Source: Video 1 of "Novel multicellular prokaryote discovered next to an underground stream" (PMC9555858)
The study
The authors isolated strain HS-3 (Jeongeupia sacculi sp. nov., a Gram-negative bacterium) from water on a limestone cave wall in Japan, just above an underground river. They grow it on solid and in liquid medium and use light, fluorescence and electron microscopy to describe its cells and how its colonies develop.

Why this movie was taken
It is part of the basic description of colony growth on a solid surface, and is the original time-lapse behind a figure panel of still images of a growing colony's edge. Colonies on agar were filmed directly in the Petri dish under an upright light microscope with a ×10 or ×40 objective. The view is a single grayscale transmitted-light panel with no fluorescence; the exact contrast method is not stated for this movie. No treatment is described. Scale bar 100 µm. No clock is printed, and the frame interval and total duration are not given; the related stills are timed in hours. Many frames in the file are repeats. The black side bands are padding.

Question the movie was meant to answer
As the colony grows, what happens to the outline of its edge and to the shape and arrangement of the cells there and further in?

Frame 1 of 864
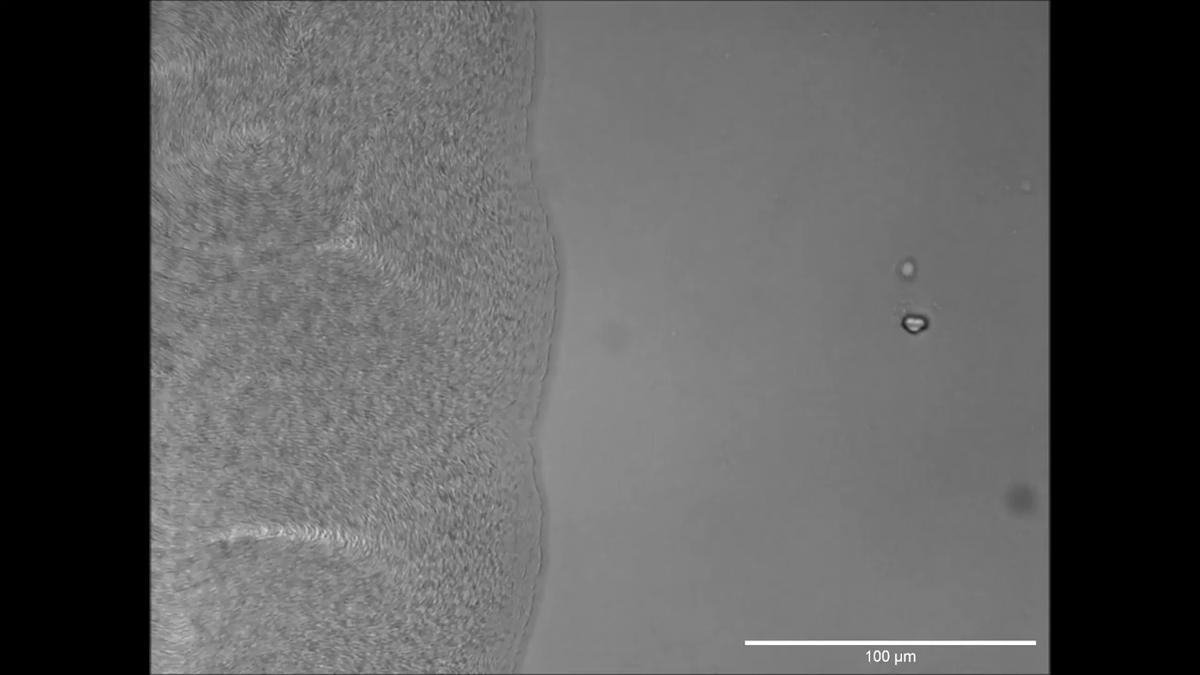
The colony of HS-3 is a dense sheet of Gram-negative cells growing across agar. Each cell takes up nutrients, elongates and divides, and because its neighbours hem it in, new biomass must push outward over bare agar, slide past other cells or pile upward. In other rod-shaped bacteria, this crowding makes neighbours line up side by side like molecules in a nematic liquid crystal, with defects where orientations clash. The movie asks how the edge outline, cell shape and cell arrangement change as the colony grows.

At the start the colony is already well established. Its front is continuous and only gently lobed, with shallow notches between broad bulges and no isolated cells ahead of it, so the cells probably advance as a cohesive body rather than by swimming out singly. A thin, low-contrast rim roughly 10 µm wide borders the agar, probably only one or a few cells deep, with faint outlines running along the edge. Behind it, elongated cells are packed into a fine grain that curves in local swirls, so order is regional rather than colony-wide. Bright ridges crossing the interior may mark where differently oriented domains meet, or where compressed cells have buckled upward; a single frame cannot separate these.

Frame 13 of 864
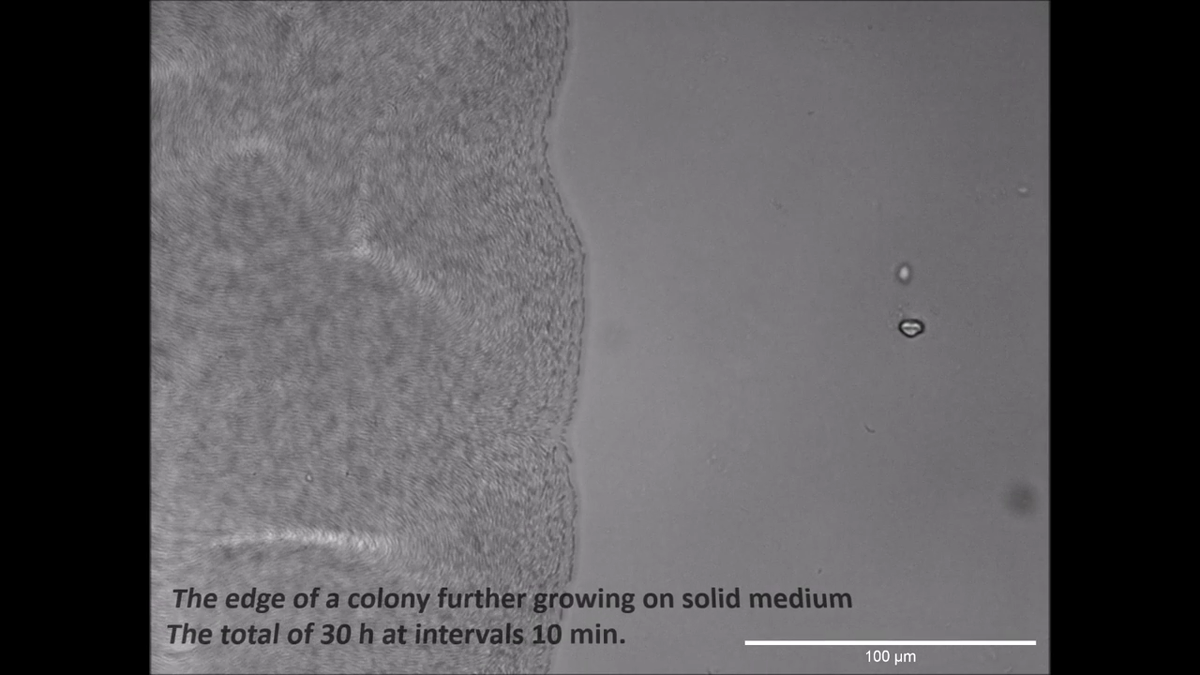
The colony is advancing over bare agar as a continuous sheet, driven probably by elongation and division behind the front, with cells pushing their neighbours outward. Most of the front has gained roughly 9–12 µm, but the upper notch has gained only about half that, so it deepens as the lobes beside it move ahead. No cells separate from the colony, which supports cohesive expansion. The caption gives 10 min between images; counting distinct images, this is probably only 20–30 min of growth.

The rim now resolves into slender cells lying end to end, in rows parallel to the margin, partly because the focus has shifted. Lateral contact and adhesion to agar could hold them along the edge while growth behind pushes them. Further in, cells still form curved domains. The bright ridges persist and extend a little toward the front, favouring lasting structures over momentary buckles. Interior softening is mostly focus, so it does not show thickening.

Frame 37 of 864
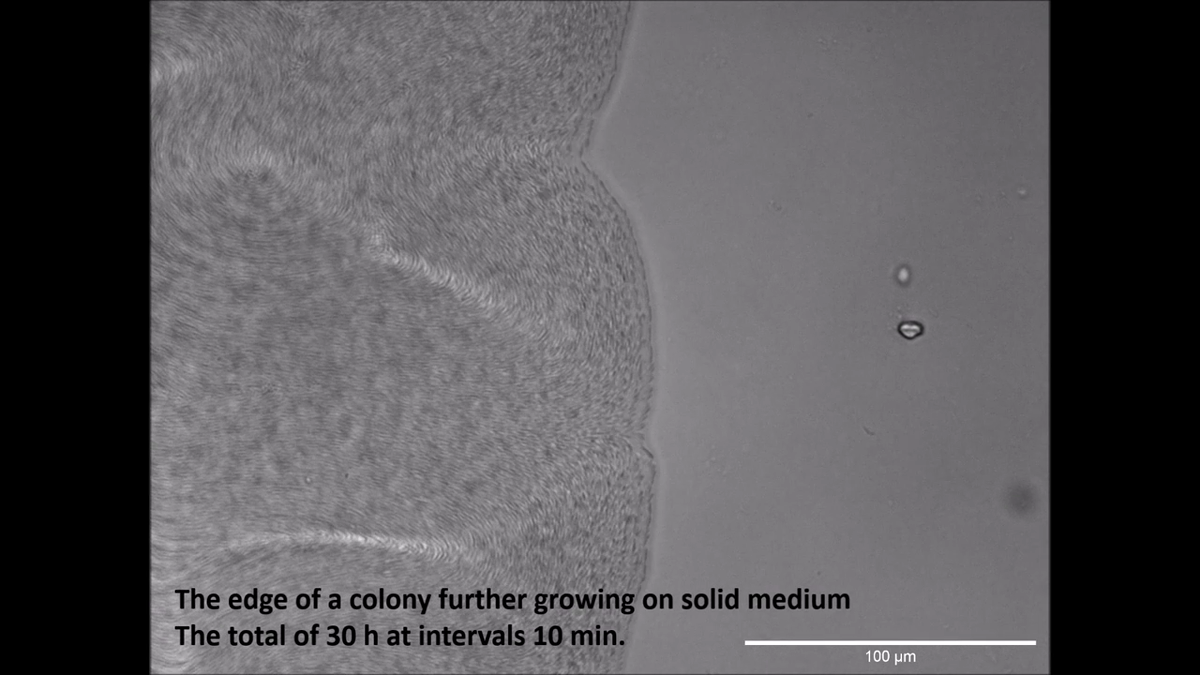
The colony keeps spreading at a steady pace, its lobes gaining roughly 23–25 µm, probably over 40–50 min. The upper notch gains only about half that and sharpens into a cleft. The lower notch keeps pace and becomes shallower, so notches do not all deepen; local differences in outward pushing or in resistance at the margin could explain this.

Slender cells still line the lobes parallel to the margin, whereas at the lower notch cells behind the front fan toward it, and one lies obliquely at the margin. Alignment along the edge is therefore interrupted there.

Both bright ridges lengthen at their outward ends by about 25–35 µm, roughly matching the advance of the front. Cell rows arc around these ends, which favours ridges as lines of sharply bent alignment, laid down as newly grown cells join the ordered interior. Buckling could still accompany the bending. The curved grain deeper inside is clearer, partly because focus has improved.

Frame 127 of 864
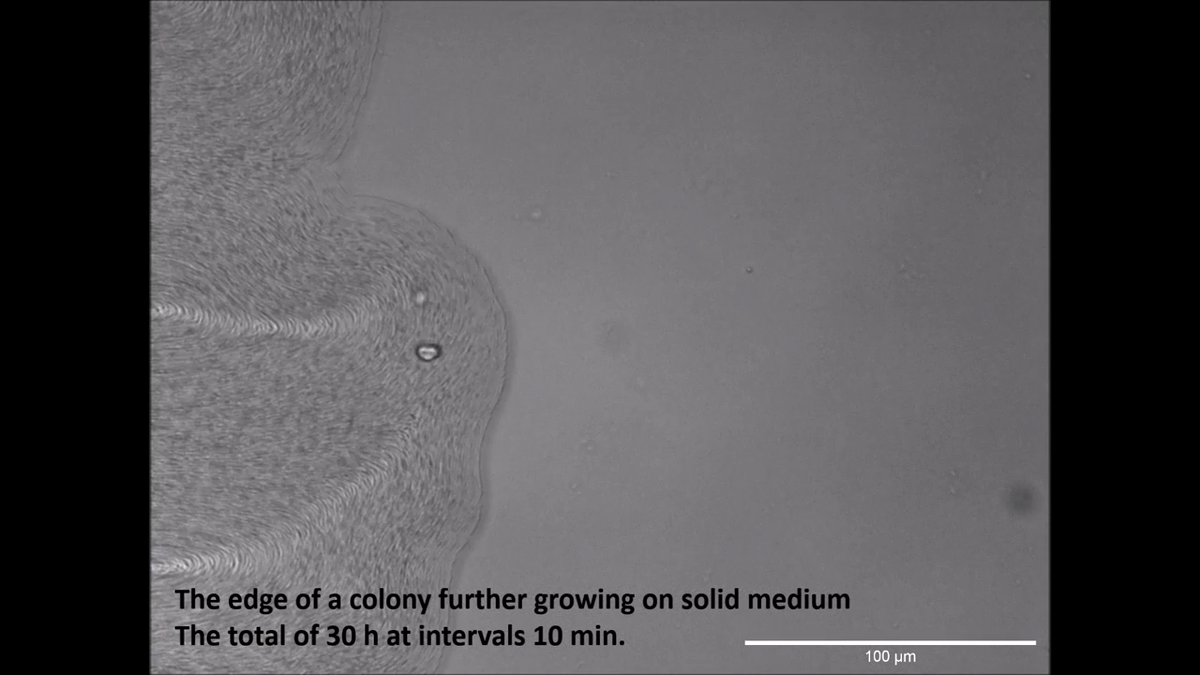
The middle lobe is outgrowing its flanks while cells behind it settle into longer, smoother alignment. The field was moved to follow the front; using the agar particles as landmarks, the lobe advanced roughly 115 µm over about 2.5 h (from the caption), while the upper notch and neighbouring lobe gained only about 80 µm. The notch has deepened to about 60 µm, but the lower one filled in. The lobe has passed over the particles without splitting, so its cells move as a cohesive sheet that can flow around small obstacles.

Between the ridges, short grain became nearly continuous rows pointing toward the front. Growth and crowding probably rotate cells into this nematic-like order; elongation may contribute, but individual cell ends are not resolved. Before the move, rows inside the neighbouring lobe also curved into nested arches, forming a broad U-bend well behind its margin, so order and bending build up together.

Each ridge lengthens behind the front, broad where new and narrower further back, with rows bending sharply across it. This strengthens the reading of ridges as orientation boundaries that sharpen with age, though buckling remains possible.

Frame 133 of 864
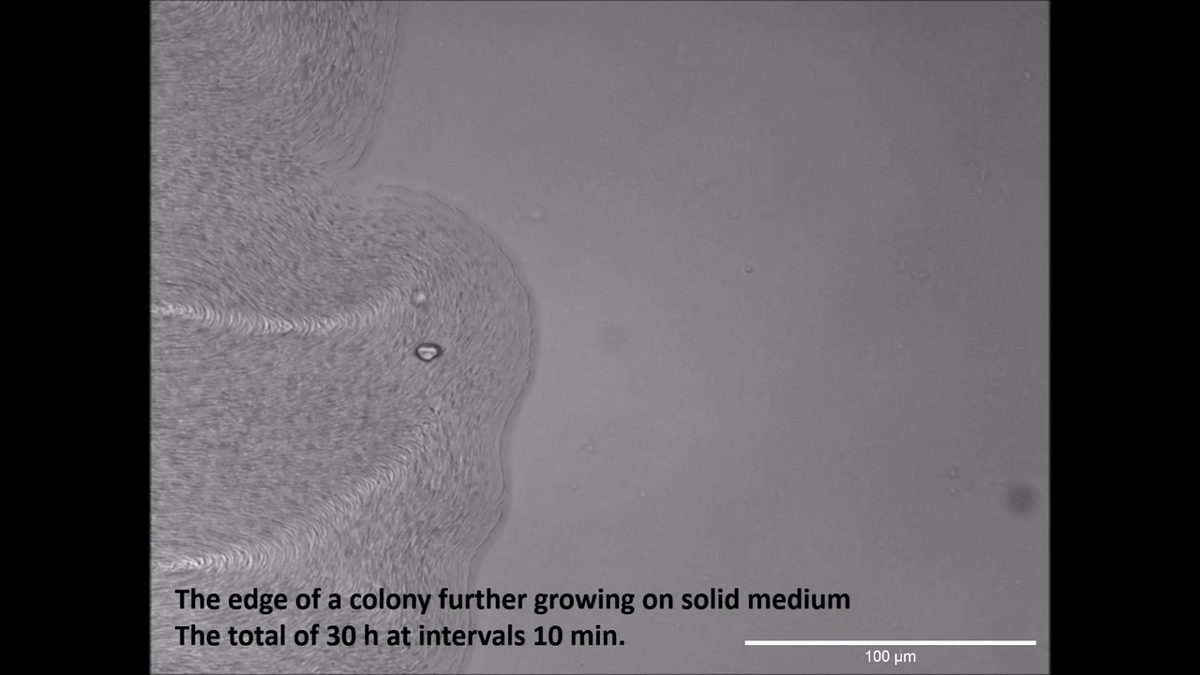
The colony keeps expanding at about its earlier rate, with the middle lobe and its lower flank gaining roughly 9 µm and the lobe above about 7–8 µm, probably over 10–20 min. The middle lobe also swells sideways while the lobe above expands toward it. Their margins draw closer, so the upper notch is narrowing into a cleft, probably because growth pushes cells outward all around each curved front.

The ridges lengthen by about 8–14 µm, keeping pace with the front and trailing it by some 25–35 µm. That steady lag suggests newly added cells stay aligned along the margin at first, then turn into the interior rows, bending sharply at the boundary. Older ridge segments stay nearly in place, so the pattern is mainly extended at its outer end, although cells could still slide along it. The upper ridge now reaches the smaller agar particle, but it formed well behind that point, so the particle did not start it.

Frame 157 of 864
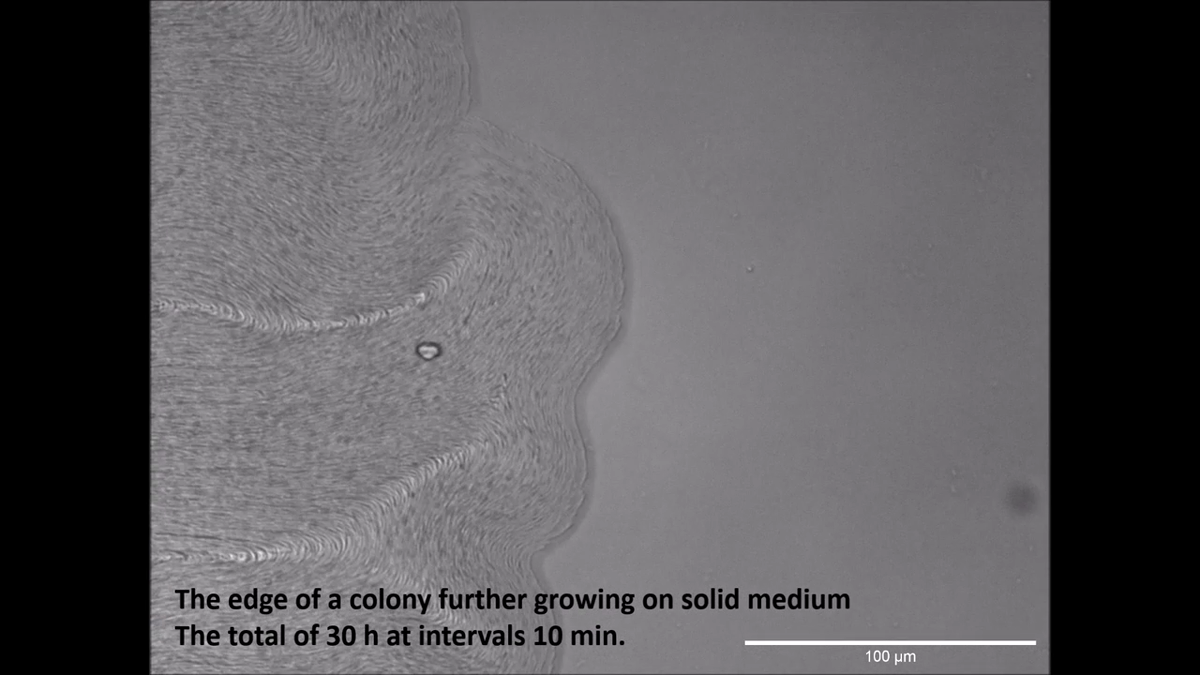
The colony is reshaping its edge by filling one notch while deepening others. Over probably about 40 min, the middle lobe and its lower flank advance roughly 30 µm and the lobe above about 25 µm, yet the upper notch's floor moves outward about 40 µm. The facing margins have met and now form one continuous rim with only a shallow notch, probably because both lobes swelled into the cleft. Meanwhile, the middle lobe's lower flank bulges out as a secondary lobe, bounded by a new dip above and a deeper notch below.

Both ridges lengthen by roughly 25 µm. A tiny dark, comma-shaped spot moves steadily with the lower ridge's tip, where margin-parallel rows meet outward-pointing interior rows; it may be a moving orientation defect. The upper ridge now extends past the small particle, which stays put, while older ridge segments narrow further. Below the lower ridge, rows fan into the new bulge, suggesting that alignment and outline change together, though not which drives the other.

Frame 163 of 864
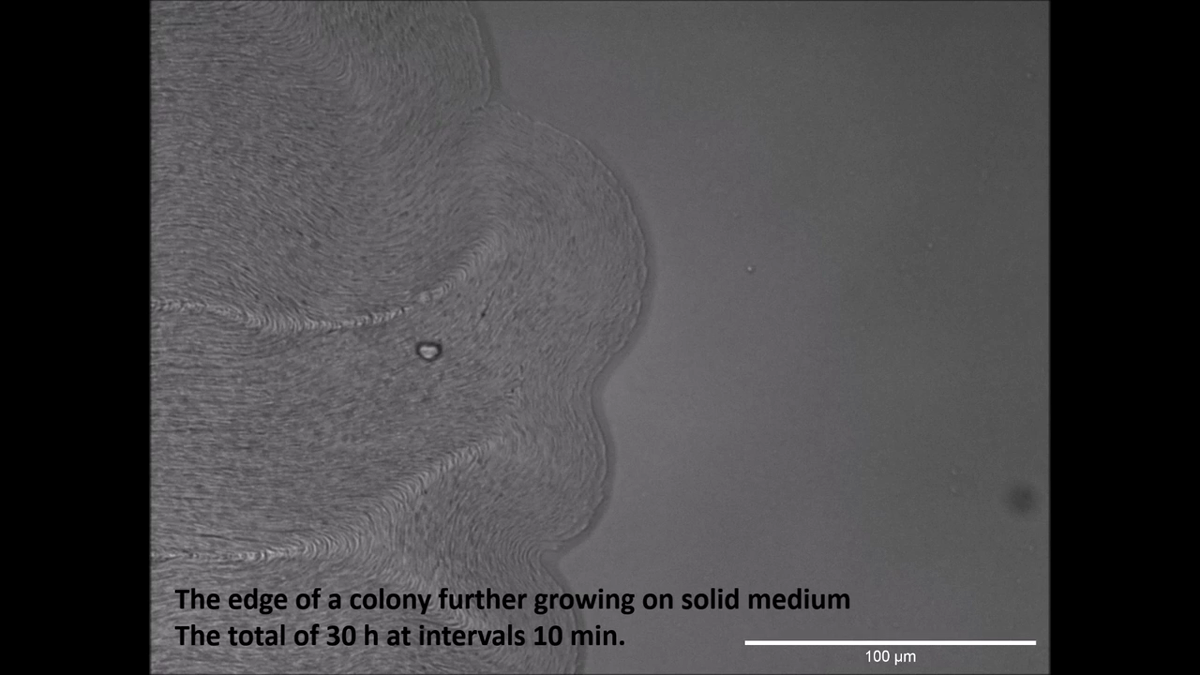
The colony keeps extending as one sheet, and it appears to yield mostly in the outer band while the older interior holds its pattern. Over probably only about 10 min, the middle and lower lobes advance roughly 8 µm, the upper lobe about 7 µm, and the secondary lobe and the dips beside it about 6 µm, so the outline keeps its shape. The upper notch moves outward as its two flanks advance, staying shallow rather than reopening.

A dark mark in the cell layer between the ridges is carried about 6 µm outward, and the spot near the lower ridge's tip also moves outward. Distinct spots on the older ridges, like the agar particle, barely shift. Cells near the front are therefore probably pushed along by growth around and behind them, while those along the ridges may be held by crowding or adhesion.

The upper ridge lengthens by roughly 8 µm, and an older stretch narrows, consistent with rows tightening into a sharper bend. Clearer rows inside partly reflect focus.

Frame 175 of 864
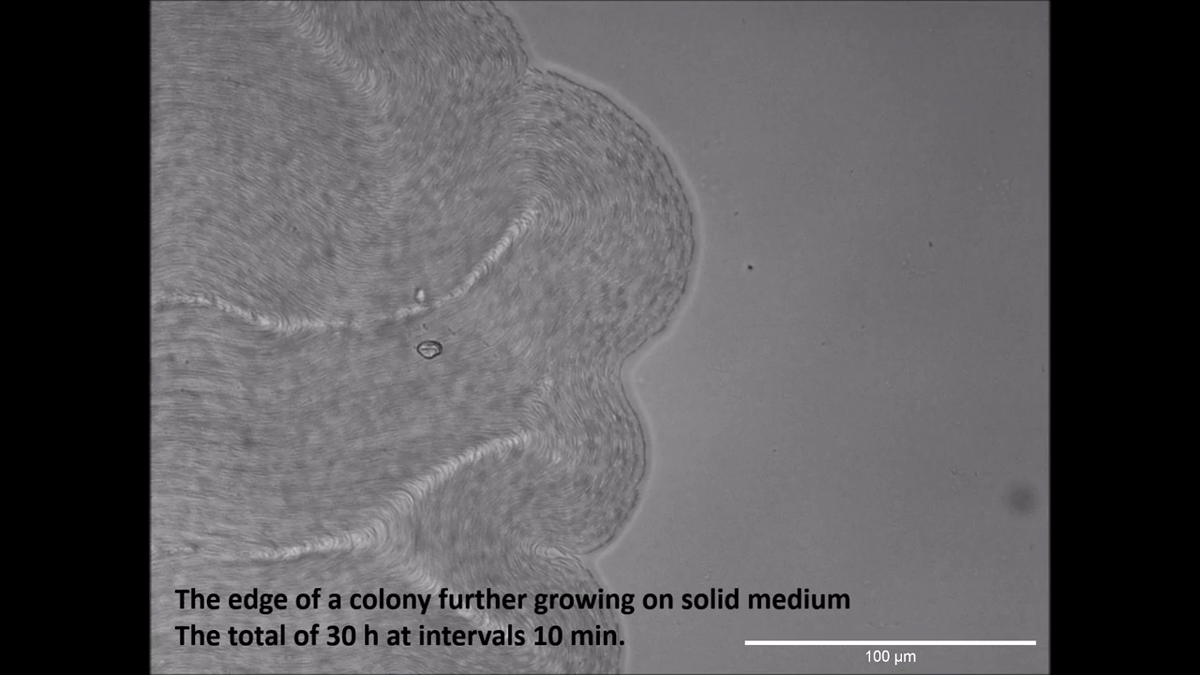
The colony keeps expanding at its earlier rate, with the middle lobe gaining about 16–17 µm in two similar steps, probably over 20 min. The secondary lobe gains about 13 µm but the dip between them only 10 µm, so that dip deepens. The upper notch moves outward and also sideways, away from the middle lobe's centre, so the middle lobe is spreading laterally at the expense of its neighbour's share of the front. Growth pushing outward around the curved margin could do this.

Both ridges lengthen by about 14–17 µm, and their tips keep pace with the front while the agar particles stay put. A change of focus makes the ridges look brighter, so the brightening is not growth. It also makes clear that the lower ridge joins a second band running outward below it. Three sets of cell rows meet there around a triangular region, resembling a three-fold nematic defect. A similar bright band crosses the upper lobe, so such boundaries probably recur between lobes. Height remains unresolved.

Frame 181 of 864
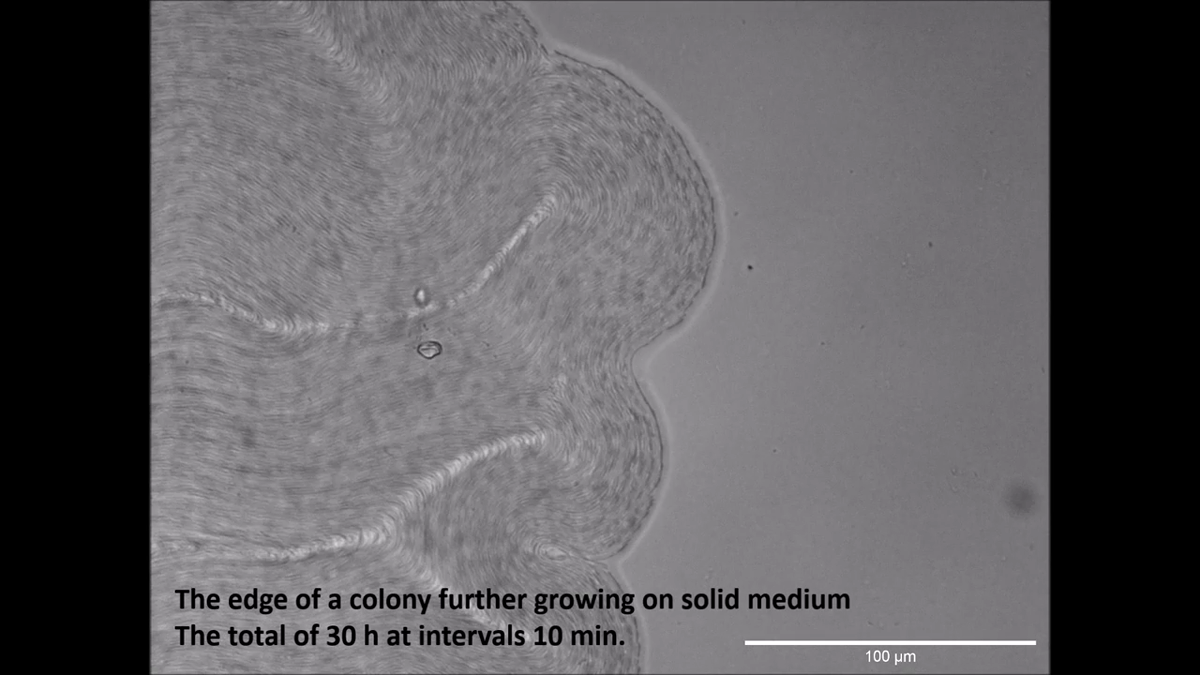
The colony adds another step at its established pace, and each lobe sets the speed of the boundary behind it. Over probably about 10 min, the middle lobe advances roughly 8 µm and the upper ridge's tip follows by about 8 µm, while the secondary lobe and the lower ridge's tip gain only 5–6 µm. This matching suggests that cells turn from margin-parallel into interior rows at a fairly constant distance behind the local front.

The dip between these lobes gains only about 4 µm and shifts toward the middle lobe, so it deepens as the secondary lobe widens. A short bright patch roughly 25 µm behind it moves outward with it, and rows curve around the patch; it may be a young orientation boundary, though a local buckle could look similar. The lower notch, by contrast, gains about 10 µm and is becoming shallower, probably because both flanks swell into it, as happened at the upper notch.

The upper ridge's stem also narrows, continuing its sharpening with age.

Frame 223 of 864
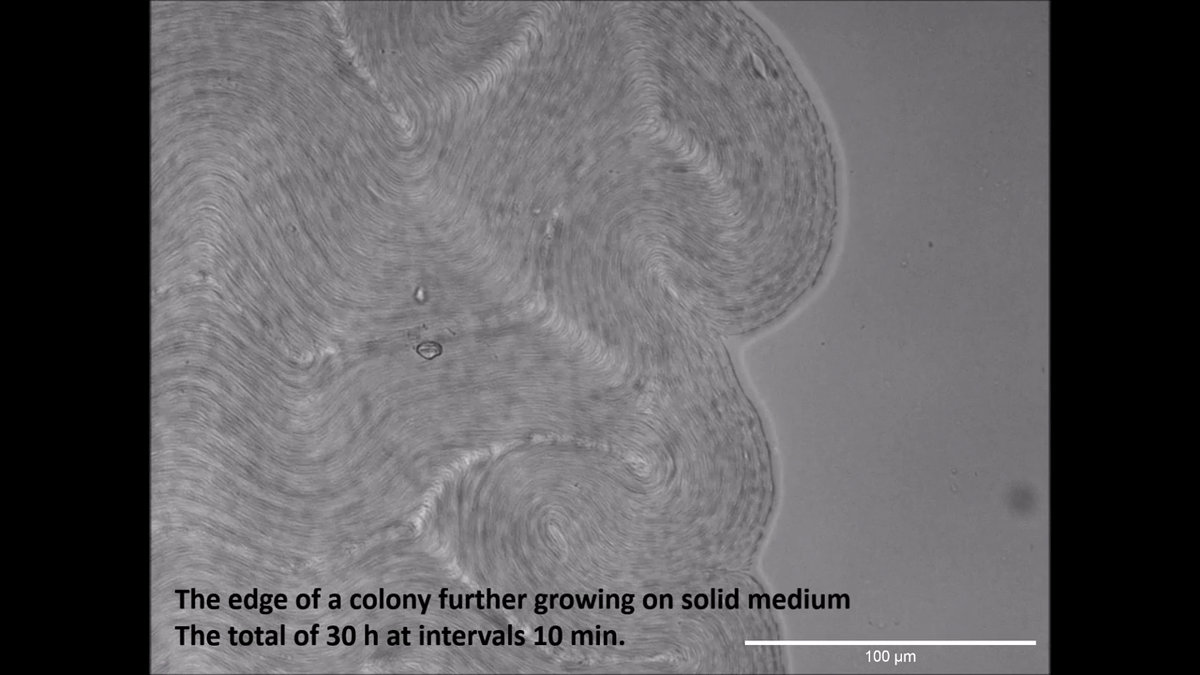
The ordered interior is now bending and rebuilding its alignment while the front advances about 42 µm, probably in about 70 min. Cell rows deep inside become strongly sinuous, and new sharp bends run across them. The upper ridge's middle breaks up into fragments, and the inner stem of the lower one fades, so ridges do not simply persist and sharpen. Rows that keep elongating while confined are probably compressed end to end and buckle, perhaps within the plane, turning old boundaries into new ones.

Below the lower ridge, rows have wrapped around the bright patch into an oval whorl. The patch hardly moved outward this time, so it looks more like an orientation defect than a young ridge.

The dip beside the middle lobe first lagged, leaving a rounded pocket; its floor then jumped outward about 17 µm, probably as the facing margins met. Rows bend sharply behind this junction, suggesting that closing notches may seed boundaries.

